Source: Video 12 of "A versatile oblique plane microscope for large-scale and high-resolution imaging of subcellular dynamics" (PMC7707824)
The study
The authors build a single-objective light-sheet microscope, in which an oblique light-sheet is launched and the fluorescence collected through the same objective, and test it on a range of living and fixed samples.

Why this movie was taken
It is part of a test of volumetric imaging combined with local optical stimulation. Mouse embryonic fibroblasts express a photoactivatable Rac1 (PA-Rac1) tagged with mCherry (red here), imaged in 3D with a 561 nm light-sheet. A 488 nm beam scanned over a small rectangular region activates PA-Rac1. This is a 3D rendering (Imaris) of the same cell as Video 11, which is described as 15 min without stimulation followed by 15 min with it. The white outline in the later frames probably marks the stimulated region; the caption does not say so. Single panel, one volume every 10 s, clock in seconds at top right (0 to 1790 s). Scale bar 10 µm.

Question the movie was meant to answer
Does the shape or surface of the cell change when PA-Rac1 is activated in one region, and if so where and when?

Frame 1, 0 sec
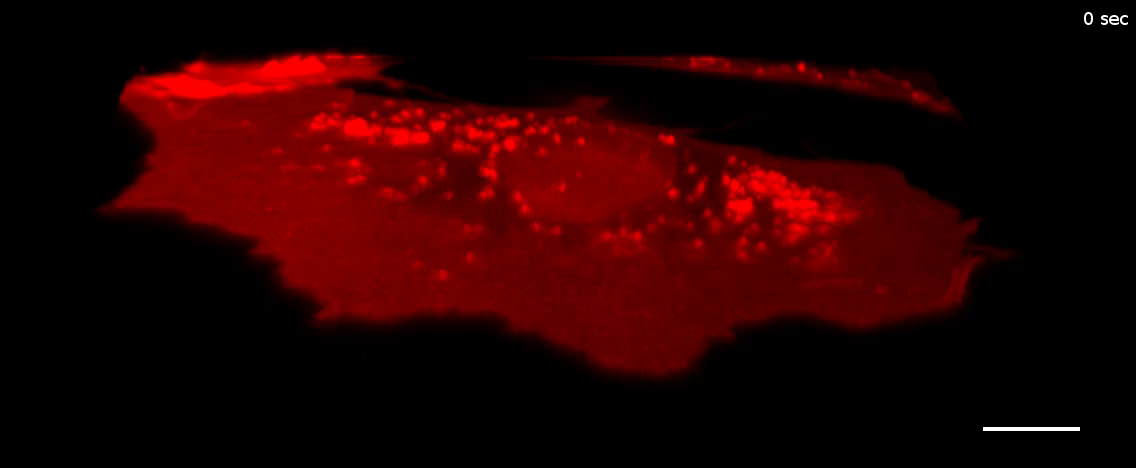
The system is a mouse embryonic fibroblast whose leading edges are built by Rac1, a small GTPase that in its active form recruits the WAVE complex. WAVE switches on Arp2/3, and the resulting branched actin pushes the membrane out as lamellipodia and ruffles. In the standard PA-Rac1 design, a LOV domain covers the effector-binding face of an active Rac1 mutant; blue light frees it, and it recloses within about a minute in the dark. The 561 nm imaging light should leave it caged, so the experiment asks whether local 488 nm light is enough to remodel the nearby surface. The mCherry reports where the protein is and how thick the cell is, not whether Rac1 is active.

At the start the cell is well spread, roughly 90 µm long, and its diffuse PA-Rac1 fills a thin sheet around an oval nucleus. The view is tilted, so distances across the cell's short axis look about 1.6 times too short against the scale bar. Its margin runs in concave arcs between pointed corners, as expected where contractile edges hang between adhesions, and a thin process extends from one tip. Bright puncta crowd around the nucleus, probably endosomes or lysosomes in which mCherry resists degradation. Brighter cells lie along the upper border; the view from above in Video 11 shows one joined to the fibroblast by thin strands. No stimulation region is outlined, so this is the baseline; one frame cannot show how active the edge already is.

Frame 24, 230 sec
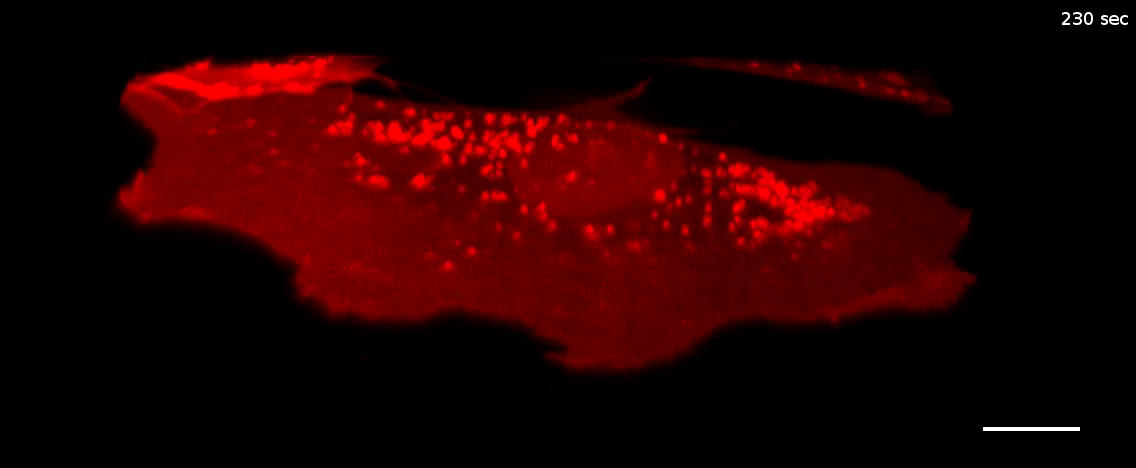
The fibroblast is already remodelling its edge without any outlined stimulation, so local protrusion and ruffling alone will not prove that PA-Rac1 was activated. A ruffle first thickens the central corner, the lowest point of the margin below the nucleus, at 80–100 s, and is gone by 120 s. In Video 11's axial section of the same cell this edge stands up off the surface, so the brightening is a raised fold and need not mean Rac1 recruitment. Further toward the left tip, a protrusion partly fills a concave bay by about 120 s. A bright patch about 10 µm wide appears just inside that edge at 140–150 s, thins to streaks by 190 s and is almost gone at 230 s, when the bay has reopened. Both fit lamellipodia that lost their grip and folded back. Endogenous Rac1 probably drives them, though some dark activity of PA-Rac1 is possible.

Elsewhere, the left tip pulls in by about 2 µm after 80 s, and the thin process at the opposite end is lost. A slender process beside the nucleus lengthens by several micrometres. The puncta shift and a dense cluster loosens, consistent with vesicle transport, while the overall spread stays similar.

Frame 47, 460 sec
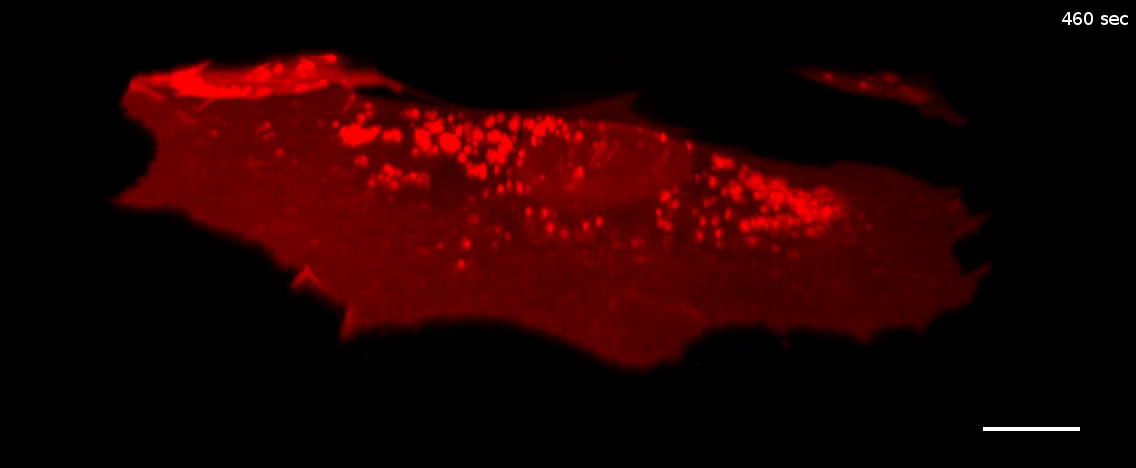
The fibroblast keeps cycling its margin through protrusion, ruffling and retraction, and with no outlined stimulation this remains baseline. Below the nucleus, bright patches of thickened cytoplasm appear just inside the edge at 310 s; another, about 5 µm wide, stands there at 380 s and is gone by 420 s. This repeat supports the earlier reading of failed lamellipodia folding back, each within a minute or two.

At the right pole, the cell sends out a thin process about 9 µm long by 270 s. It curves back alongside the edge at 340 s and is gone by 380 s, so it was probably never firmly anchored. The pole later forms a notch between two pointed corners. Toward the left, the lower margin withdraws by a few micrometres, leaving bright spikes by 460 s, probably where adhesions resist actomyosin contraction.

The slender process beside the nucleus shortens and broadens, reversing its earlier growth. Some puncta regroup into larger clumps; clustering and fusion cannot be told apart. The neighbour's strip beyond the right half shrinks, perhaps by leaving the imaged volume.

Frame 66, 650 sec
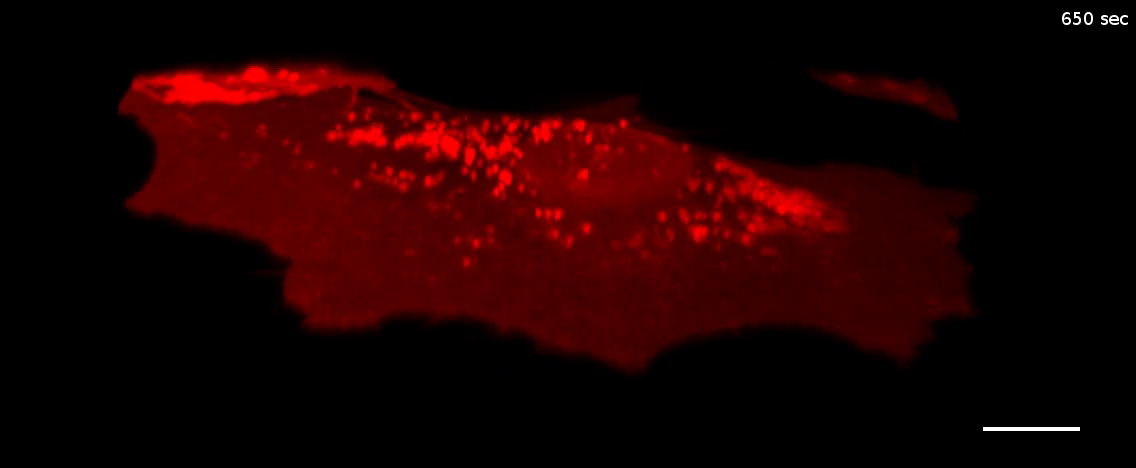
The fibroblast now holds on to protrusions instead of folding them straight back. On the lower margin toward the left, both spikes disappear by 490 s and a faint thickened patch lies just inside the edge. This weakens my reading of them as adhesion-anchored: they were more likely collapsing folds or weakly held retraction remnants. A thin process appears there by 560 s and tilts by 590 s. The edge then advances 2–3 µm by 620 s, leaving a scalloped lobe still spread at 650 s. The lower-right corner advances by a similar amount from about 580 s and also stays out. Such speeds suit Arp2/3-driven lamellipodial growth, and the persistence suggests that new adhesions formed, though neither is labelled.

Elsewhere, failed protrusions continue. A small fold rises at the central corner at 530 s and fades within about half a minute. The right pole's notch closes with bright folded edges at 490 s that thin afterwards, and the left tip thickens and blunts at 520–560 s. The bay right of the central corner partly fills, then reopens into a smooth arc. No stimulation is outlined, so even lasting protrusions count as baseline.

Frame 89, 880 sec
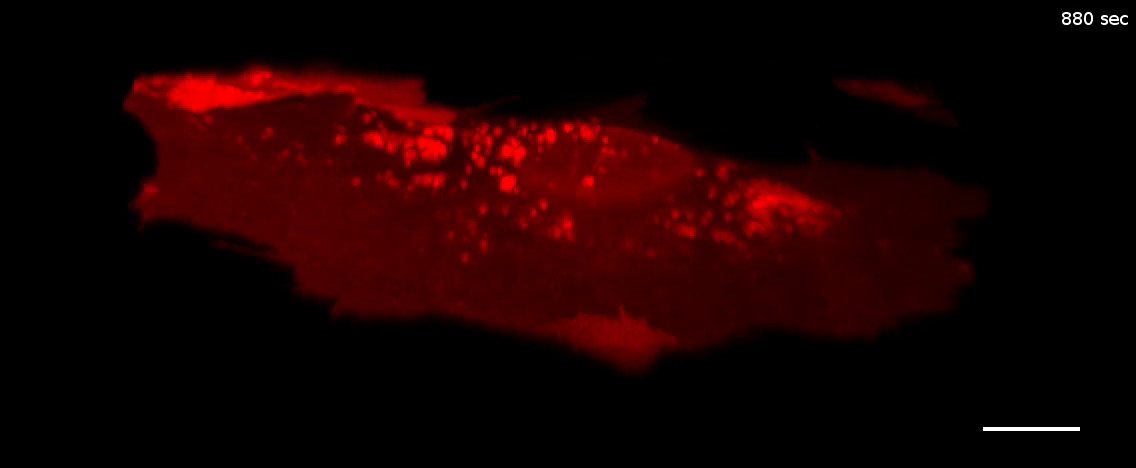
The fibroblast's lasting lobe fails after all: it reaches left as a fingered process by 730 s, folds up at 750–760 s into a bright band about 20 µm long, and by 800 s has withdrawn to a thin spike. My earlier suggestion of stabilising adhesions was premature; any attachments held for only about two minutes.

The lower-right corner lets go in a similar way. Still pointed at 710 s, it has pulled in by several micrometres at 730 s, with a thickened patch about 8 µm wide just inside. The neighbouring bay flattens mainly because this corner was lost, probably as its adhesions gave way under contraction. A fold rims the right pole at 840 s, and by 880 s the central corner carries a ruffle about 13 µm wide with a spiky inner border; Video 11's axial section shows that edge curling up off the substrate.

The bright neighbouring cell spreads a lobe along the fibroblast's upper border. With no outline, this vigorous ruffling closes the roughly 15-minute baseline, so stimulation must be judged by location, size and persistence.

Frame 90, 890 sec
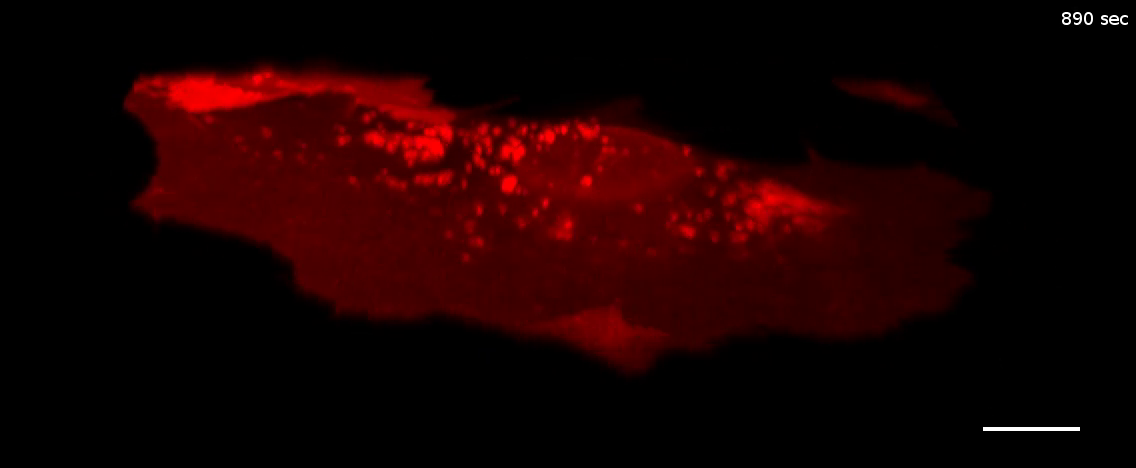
The fibroblast is still at baseline, with no stimulation region outlined, and this 10 s step mainly shows how quickly its ruffles and vesicles turn over. The ruffle at the central corner changes shape: its broad, ragged inner border becomes a single peak as the right half of the thickened patch pulls back by about 2 µm, while the outer corner stays in place. The fold is probably collapsing or sliding over the cell's upper surface as its branched actin reorganises, rather than the attached edge moving.

One bright punctum appears to travel about 3 µm along the upper border of the nucleus. If it is the same vesicle, its speed of roughly 0.3 µm/s suits motor-driven transport on microtubules better than diffusion. Most nearby puncta barely move, and another appears below the nucleus, perhaps arriving from a different depth. The overall spread is unchanged, giving a clear reference shape for judging stimulation.

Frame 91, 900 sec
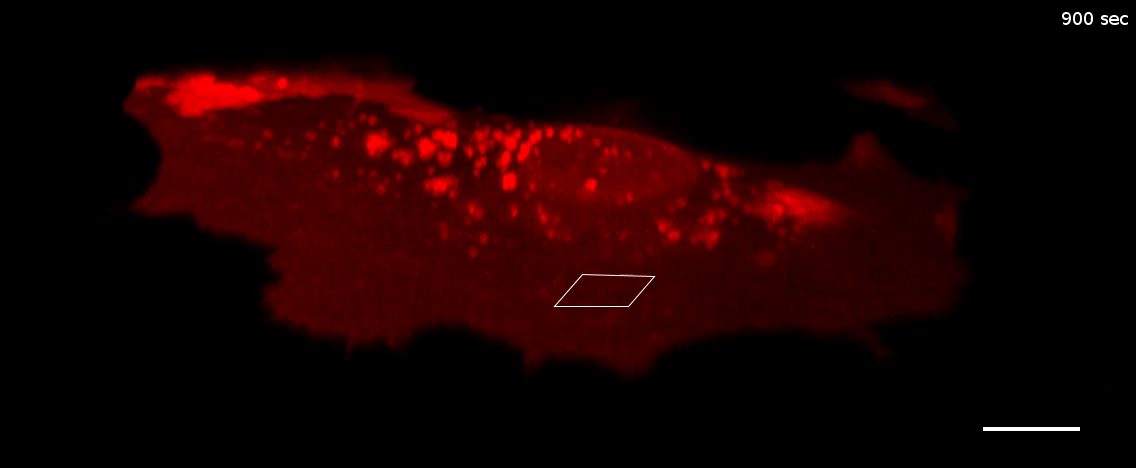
The fibroblast enters the outlined phase already rearranged, but probably not because Rac1 responded within 10 s. Toward the left, its lower margin lies about 3 µm further out. The central corner's thick ruffle has flattened into a broader, thin lobe. The right pole has pulled in by about 2 µm, while a small peak rises on the upper margin nearby. Most perinuclear puncta have also regrouped, far more than between 880 and 890 s. Growth of 3 µm in 10 s would mean at least 18 µm/min, well above typical fibroblast lamellipodia. An unrecorded pause between the two recordings is therefore the likelier explanation, with the baseline cycling continuing through it.

The outline lies in the thin sheet between nucleus and central corner, and it almost certainly marks the lit area: Video 11 draws its stimulation rectangle around nearly the same centre. The sizes differ, about 8 by 3 µm in this tilted view but about 13 µm square from above in Video 11, where it ends some 4 µm short of the margin. Activated PA-Rac1 therefore has little distance to cover to reach the edge. The protein shows no enrichment or thickening in the outline, so the surface has no visible local response yet. This frame is the better reference shape: a Rac1-driven response should appear as new, sustained ruffling or protrusion in or near the patch.

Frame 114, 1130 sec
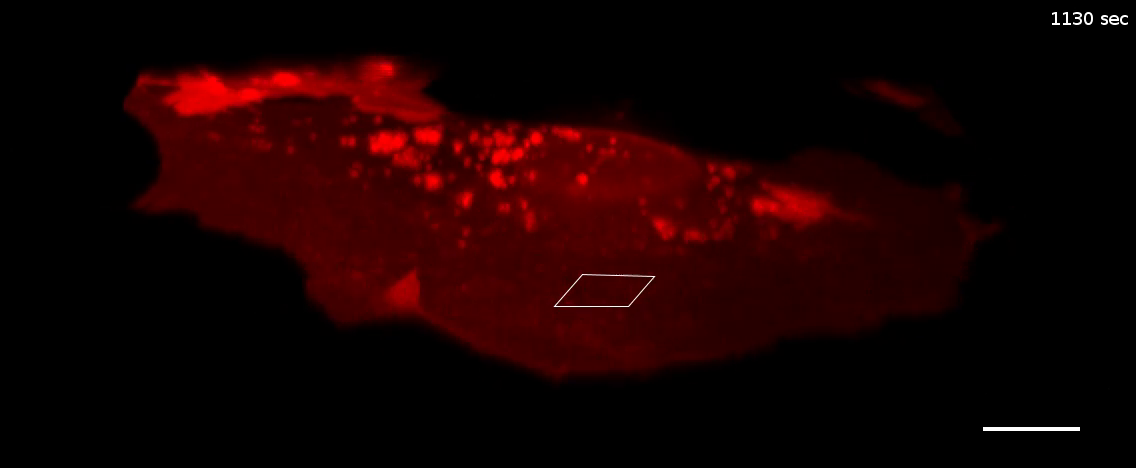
The fibroblast now protrudes along the margin nearest the outlined patch and keeps most of the gain, the first change that fits a local PA-Rac1 response. The bay left of the central corner is filling by 940 s and filled by 980 s, and at 1020–1050 s that corner becomes a broad, convex lobe. The near margin then lies over 3 µm beyond its average baseline position, whereas in the baseline it strayed by less than 1 µm. The lobe slips back slightly by 1090 s, while the bay to its right fills by about 2 µm, leaving a smooth, bowed edge at 1130 s. Active Rac1 spreading a few micrometres from the patch could drive this through WAVE and Arp2/3; the patch itself shows no thickening or enrichment. The timing also fits: in PC-3 cells, local PA-Rac1 activation extends a lamellipodium after 1–4 minutes and to its full length by 5–6 (PMC4029798).

The far left margin hardly moves, but the response is not cleanly local. The right pole's upper border bulges outward and its tip sends out thin, changing processes. Toward the left, the lobe folds at 980 s, re-spreads, then collapses into a thick, triangular ruffle by 1130 s. Such turnover resembles baseline, although competition with the central lobe for shared Rac1 or actin, or changed membrane tension, is possible.

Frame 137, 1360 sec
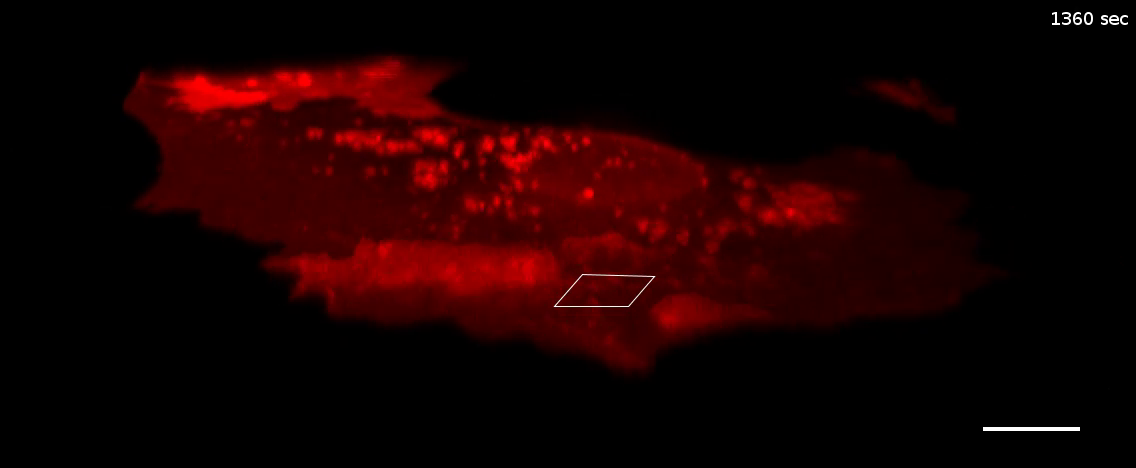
The fibroblast now ruffles repeatedly on both sides of the outlined patch, with folds larger than any in the baseline. By 1170 s the bowed margin near the patch lifts into a thickened band over 20 µm long, and the central lobe narrows back to a corner as its gain is lost. Video 11's axial section shows the edge standing up off the substrate. The fold sweeps over the patch at 1190–1210 s, roughly doubling the signal there, so that brightening is passing thickness rather than Rac1 recruitment. Seen from above in Video 11, it runs toward the nucleus at roughly 11–13 µm/min. To the right, another patch reaches about 20 µm at 1230–1240 s, then moves inward and fades. By 1340–1360 s a new band, nearly 30 µm long, fills the left side, with spiky processes at its end, and another fold sits right of the patch.

This fits lamellipodia that lift off and travel over the upper surface, as seen with PA-Rac1 in epithelial cells (PMC8042924). Retrograde actin flow in Swiss 3T3 fibroblasts averages only about 3 µm/min (PMC5299216), so flow alone probably does not carry them; the detached sheet may peel and curl back faster. Thickened area along the near margin reaches about six times the baseline maximum. Active Rac1 or its effects probably spread to nearby edges.

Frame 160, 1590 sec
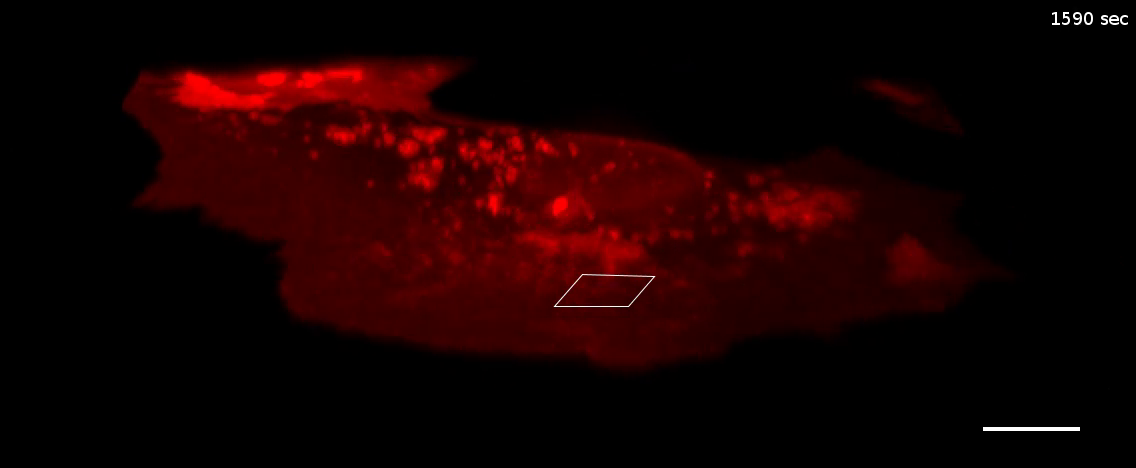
The fibroblast now cycles its whole near margin through spreading, folding and inward movement, strengthening the case for a PA-Rac1 response. The earlier band shrinks toward the nucleus by 1400 s and is gone by 1440 s, while the lamellipodium re-spreads into a smooth, convex edge. At 1480 s that edge draws back into a new fold nearly 40 µm long, about twice the largest baseline fold. Seen from above in Video 11, it travels toward the nucleus at roughly 10–13 µm/min, like the first large fold and about twice as fast as the brief baseline folds near this margin. That again suits a lifted sheet peeling back better than retrograde flow alone. By 1590 s only a streak between nucleus and patch remains, and the margin has spread again. A little over two minutes separate the two bands.

The fold crosses the outlined patch at 1490–1520 s, so the brightening there is passing thickness, not evidence of Rac1 recruitment. Active Rac1 probably feeds repeated Arp2/3-driven protrusion, while weak adhesion lets each sheet fold back. The right pole also folds at 1530–1590 s, so ruffling is not exclusively local. One perinuclear punctum enlarges, perhaps by vesicle fusion.

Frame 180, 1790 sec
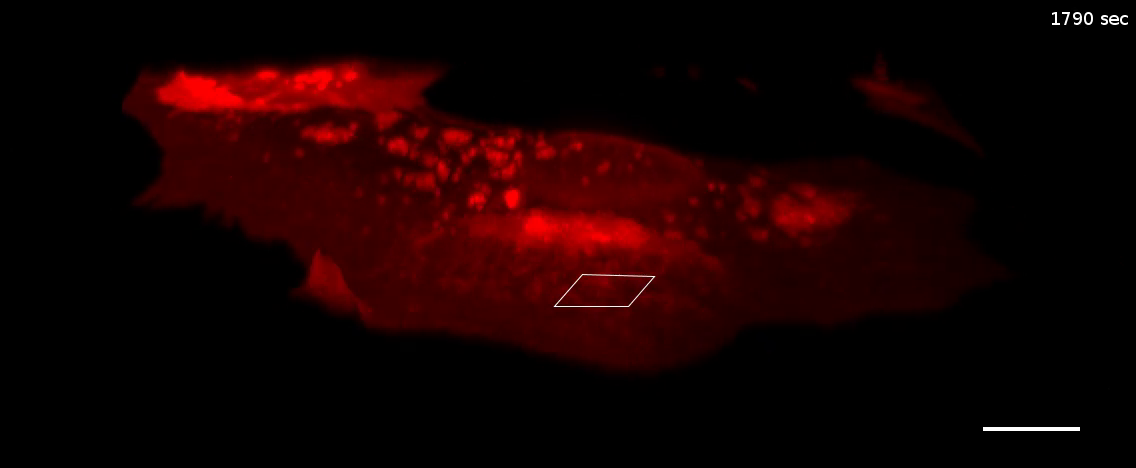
The fibroblast repeats the cycle on an even larger scale, with the biggest fold so far. Near the outlined patch, the margin re-spreads into a smooth, convex sheet by 1690 s, then draws back by 1720 s as a thick fold nearly 50 µm long. The fold crosses the patch and moves toward the nucleus at roughly 11–14 µm/min when seen from above in Video 11, narrowing by 1790 s into a bright band about 20 µm long against the older streak, probably as folded membrane and cytoplasm compact there. Meanwhile the edge grows out again as a rounded lobe, so Arp2/3-driven assembly probably restarts while the old ruffle is carried inward.

This fold follows the last by about four minutes, so the earlier gaps of two to three minutes are not a fixed rhythm. The right pole's fold is gone by 1660 s and the far left tip barely moves, though the nearer left corner folds at 1650–1680 s and again at 1790 s. Recurrence, size and location favour a regional PA-Rac1 response over baseline, but one cell without a light-only control cannot prove it.

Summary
This fibroblast moves its edge through Rac1: active Rac1 recruits WAVE, Arp2/3 builds branched actin, and the membrane advances as lamellipodia, which fold back as ruffles when adhesion is weak. None of these steps is labelled; PA-Rac1-mCherry shows where the protein is and local thickness. From 0 to 890 s, with no outline, the cell already cycled through protrusion, folding and retraction at scattered sites, including the margin stimulated later. Folds at 80–100, 140–150, 310, 370–400 and 530 s were small and brief; a lobe spread by 620–650 s folded into a band about 20 µm long at 750–760 s, and the central corner ruffled at 860–890 s. At 900 s, when the outline appears, the cell had jumped in shape, probably across an unrecorded pause. The margin near the outline then protruded at 940–1050 s, over 3 µm beyond its baseline average, and ruffled repeatedly from about 1170 s. Folds reached nearly 40 µm at 1480 s and 50 µm at 1720 s. Seen from above in Video 11 they ran toward the nucleus at roughly 10–14 µm/min while the edge re-spread; this tilted view makes them look slower. Overall cell spread changed by only about 5%.

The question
The movie answers this largely, though not for cause. The surface does change after the outline appears: the margin nearest it, on both sides, protrudes and folds repeatedly. Protrusion comes first, at 940–1130 s; folding is clear at 1170–1360 s and strongest at 1480–1530 and 1710–1760 s. Thickened area along the near margin rises to six to nine times its baseline maximum, and folds recur and reach further inward. Protrusion within minutes followed by continued ruffling is also the sequence reported for local PA-Rac1 activation in PC-3 cells (PMC4029798). The patch itself brightens mainly as folds cross it, so the response is regional rather than confined to the patch. Cause remains unproven: baseline ruffling was vigorous, the right pole also folded at 1530–1590 s, the pause breaks continuity, and there is one cell with no light-only control.

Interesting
First, the response runs along 30–50 µm of margin, although the lit region is about 8 µm wide as drawn here and about 13 µm square in Video 11, ending some 4 µm from the edge. Active Rac1 may diffuse before recaging, or actin waves may spread it; scattered 488 nm light is another possibility. Confidence in the spread is moderate, in its cause low. A Rac1 activity biosensor spectrally compatible with PA-Rac1, with different patch sizes, and light-insensitive PA-Rac1 would separate these.

Second, large folds recur after about two and a half, two and a half, then four minutes, and the edge regrows while old folds move inward, several times faster than the roughly 3 µm/min retrograde flow measured in Swiss 3T3 fibroblasts (PMC5299216). This may reflect an excitable Rac1–actin cycle limited by adhesion, with each sheet lifting off and peeling back. Confidence is moderate for recurrence, low for mechanism. Imaging actin and paxillin, with Arp2/3 inhibition or more fibronectin, would test it.

Third, perinuclear puncta look larger at 1790 s than at 0 s, though not clearly fewer. Endosome or lysosome fusion, macropinocytic input or light stress could explain this. Clustering could mimic it, and so could the fading of the diffuse signal by roughly half, probably bleaching. The trend already runs through the baseline, so it does not point to PA-Rac1. Confidence is low. Lysosome markers, fluid-phase dextran and unstimulated controls would help.

